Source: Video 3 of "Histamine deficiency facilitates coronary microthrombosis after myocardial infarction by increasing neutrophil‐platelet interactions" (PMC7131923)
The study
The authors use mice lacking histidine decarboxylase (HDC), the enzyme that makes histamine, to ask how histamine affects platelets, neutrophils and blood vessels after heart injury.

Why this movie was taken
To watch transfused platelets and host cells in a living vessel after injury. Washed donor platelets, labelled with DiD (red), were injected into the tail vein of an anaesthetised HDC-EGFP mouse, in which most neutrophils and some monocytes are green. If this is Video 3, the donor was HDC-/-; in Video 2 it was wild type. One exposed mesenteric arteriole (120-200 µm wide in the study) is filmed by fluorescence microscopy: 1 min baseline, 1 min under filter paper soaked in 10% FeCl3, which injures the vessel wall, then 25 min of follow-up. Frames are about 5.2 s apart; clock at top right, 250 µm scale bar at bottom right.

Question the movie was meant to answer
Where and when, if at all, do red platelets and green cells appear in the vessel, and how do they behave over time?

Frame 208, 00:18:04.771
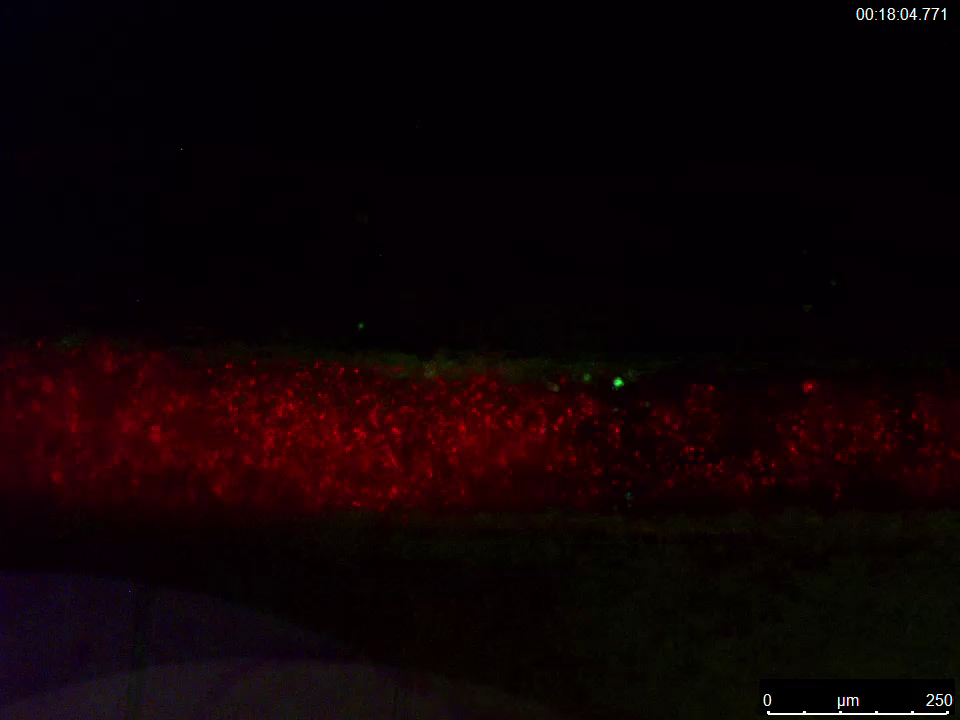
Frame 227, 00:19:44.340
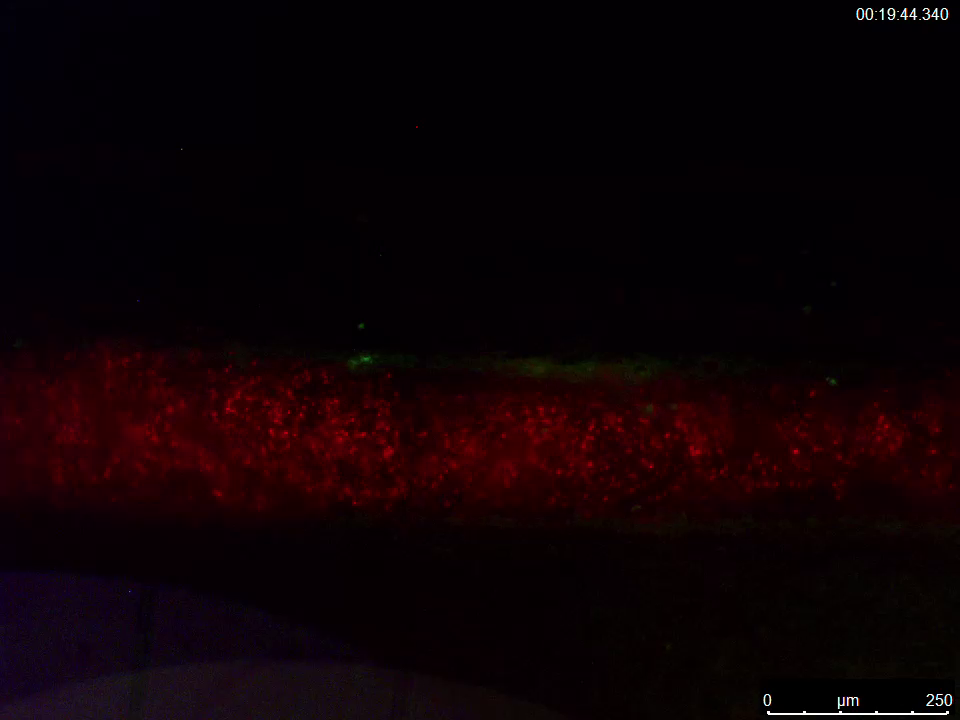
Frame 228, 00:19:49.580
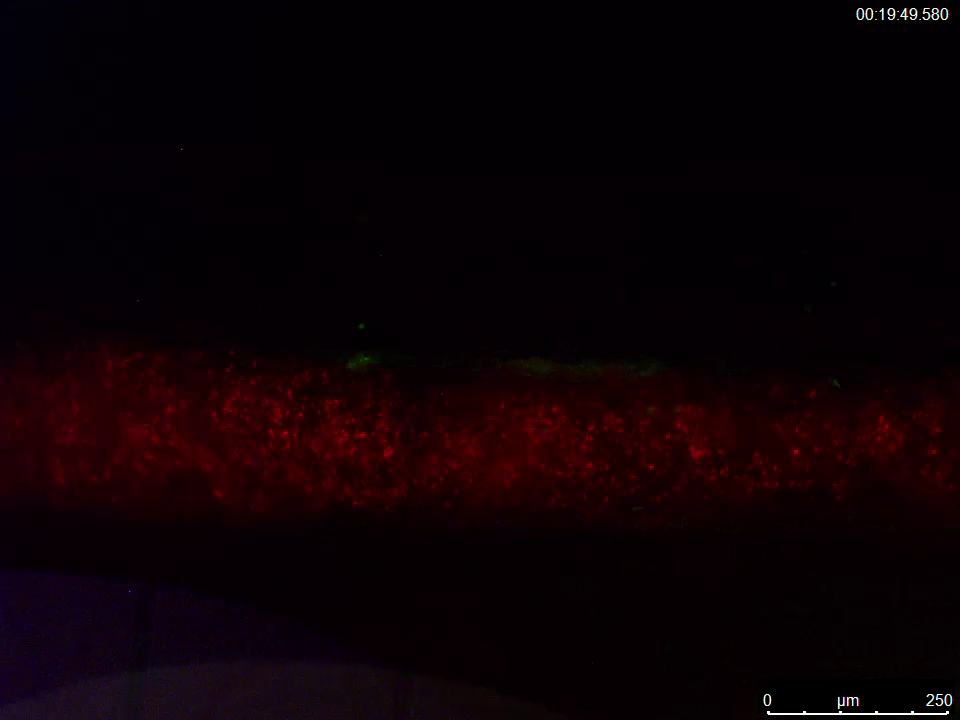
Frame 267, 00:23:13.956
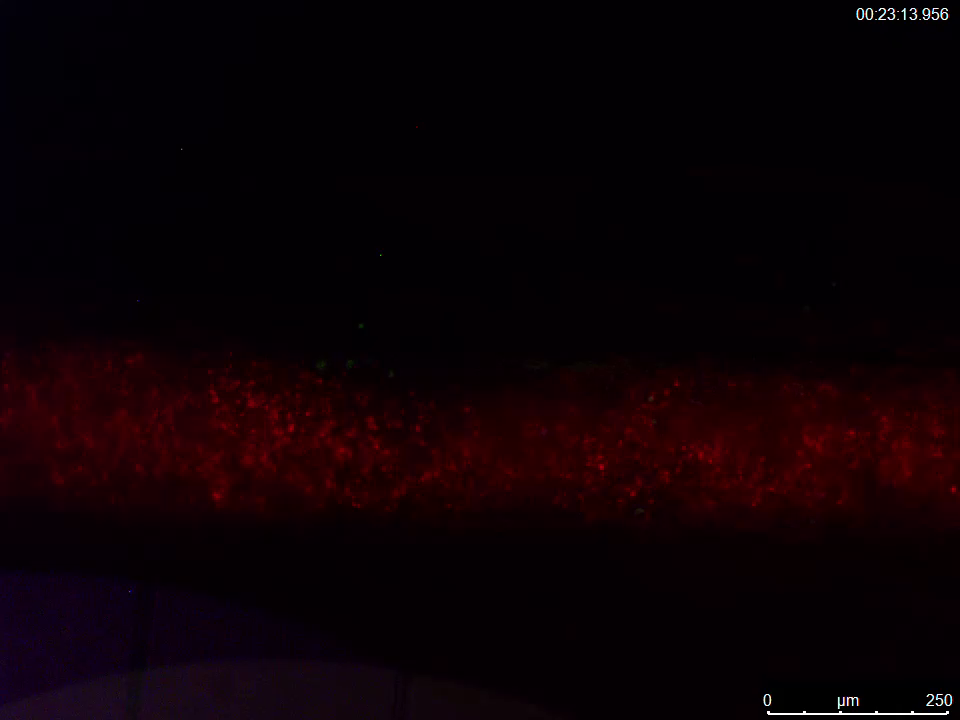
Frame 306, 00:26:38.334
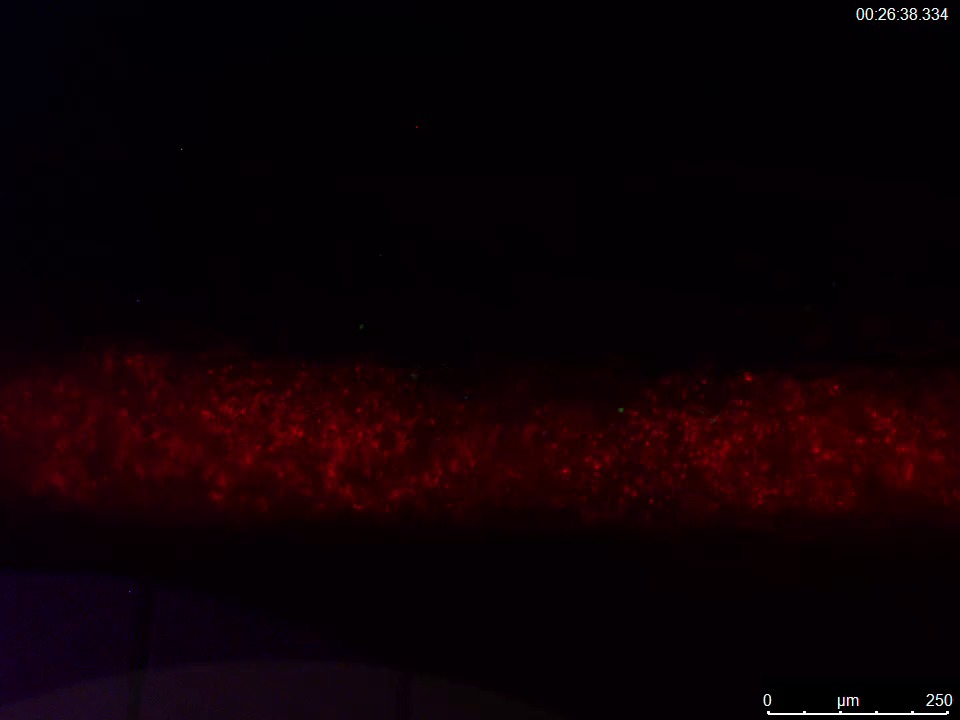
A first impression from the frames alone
Platelet mass slowly retracts against the direction in which emboli move, then is driven forward again. Seen: after the slide of 19:12-19:34, DiD-positive aggregates behind the gap move backward by up to about 75 µm over roughly two minutes, while an EGFP-positive tissue cell outside stays fixed. They then move forward 25-55 µm at 24:12-25:10. A smaller backward shift of about 20 µm followed the 12:13 embolus. Inference: a retraction lasting minutes looks slow for purely elastic recoil, so viscoelastic relaxation, platelet actomyosin contraction toward an anchored region, or a fall or reversal of local pressure are all possible. The repeated cycle suggests a clot that stores and releases tension. Platelet clot contraction is established elsewhere; backward travel of this size inside an arteriole is not explained by the background.

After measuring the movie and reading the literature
Clot remnant creeps back upstream after a slide
In one film of an injured mouse arteriole, part of a platelet clot slid downstream and the part left behind then crept up to about 70 µm back upstream over four and a half minutes before being pushed forward again; why it did so is not tested.

First, what is missing. The reader's idea is that the clot stores and releases tension. That needs a flow signal, a pressure reading and a myosin block, and none can be had from these films. The one test of generality available, whether the other vessels show a slide followed by retraction, came out 0 of 2.

What is seen is solid. In one clot in one arteriole, 22 of 33 well-tracked patches moved upstream by 10 µm or more in 4.4 minutes, the largest by about 70 µm. The lower margin and a cell outside the vessel stayed still. Some green leukocytes on the clot edge moved back too, in a separate colour channel. The smaller backward shift after the 12:13 embolus and the later forward push are also real.

Before the retraction, this material had crept forward for about seven minutes. Patches carried further came back further. Much of that is one gradient from the fixed lower margin to the freer upper one; with it removed, the correlation falls from 0.88 to 0.66. None of 33 patches went back past its earlier position. I infer slow viscoelastic recovery of an anchored remnant, at about 0.4. The reader is right that minutes are long for purely elastic recoil, but a viscoelastic clot can relax that slowly.

Several results pull the other way. The forward creep had slowed before the slide, so pressure may already have been falling. Deeper patches moved back at nearly constant speed. In Video 2, with wild-type donor platelets, 23 of 23 distal patches moved back and 10 of 13 proximal patches moved the opposite way, with no slide found beforehand, though few patches could be followed that early. That looks like compaction, as contraction would give. It also means that backward travel is not peculiar to platelets lacking histamine synthesis. Reversal of the whole stream is unlikely in the main movie, because the downstream piece went forward on balance.

The source paper shows this experiment as stills and counts and does not mention the motion in the parts read; its supplement was read to the end. The nearest paper opened, PMC7596481, reports shrinkage of platelet thrombi in vitro when flow stops and already weighs contraction against elastic spring. What I did not find in ten searches is a tracked slide and partial return in a living arteriole. That is a modest new case of a known kind, from one vessel.

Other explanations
1. Active platelet contraction: about 0.3. For: Video 2 compacts from both ends (23/23 distal, 10/13 proximal), which is what contraction predicts; course of minutes; known in vitro. Against in the main movie: mainly shear about the lower margin, with x 330-450 stretched, and a mean speed of about 10-17 µm/min against a cited 3-6 µm/min in vitro.
2. Fall or reversal of local pressure or flow: about 0.22. For: creep slowed before the slide; sudden later pushes. Against reversal of the whole stream: the downstream piece moved forward 20-45 µm over the same interval, though not steadily: about 11 µm back in frames 261-266 by median frame-to-frame flow. Falling pressure is not excluded and could be the release step.
3. Unlabelled material swelling in the gap: about 0.05. Displacement peaks away from the gap edge, but most host platelets are unlabelled.
4. Drift, wall motion, focus or display artefact: under 0.03.

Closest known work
PMC7596481, opened, nearest: in-vitro occlusive platelet thrombi shrink after flow arrest, and the authors name both actomyosin contraction and an elastic spring effect when drag falls. It also cites contraction of aggregates against flow (Auger), fibrin-independent contraction under flow (Ono) and faster contraction at flow arrest (Muthard and Diamond); these primary papers were not opened. Same: platelet mass draws back, same two candidate mechanisms. Left as new: a tracked slide-and-return in one living arteriole, tens of micrometres, with partial return toward the earlier position.
PMC6499828, opened: microclots contract and stiffen under flow; the passages read show no recoil after a break.
PMC6416331, not opened (abstract seen): contractile force of platelet aggregates.

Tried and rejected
Lower-left blue pattern: probably a fixed optical pattern, not used as tissue reference. Phase correlation around the green cell was unstable because the box included the clot margin; replaced by the cell's centroid. Patches failing there-and-back closure were dropped. Tracks through abrupt steps (frames 222-225, 279-284) are less reliable. Exponential-plus-drift fits overparameterised, not interpreted. A shared release mechanism for all movies was tested on Video 2 and not supported. Flow speed cannot be measured at 5.2 s per frame.

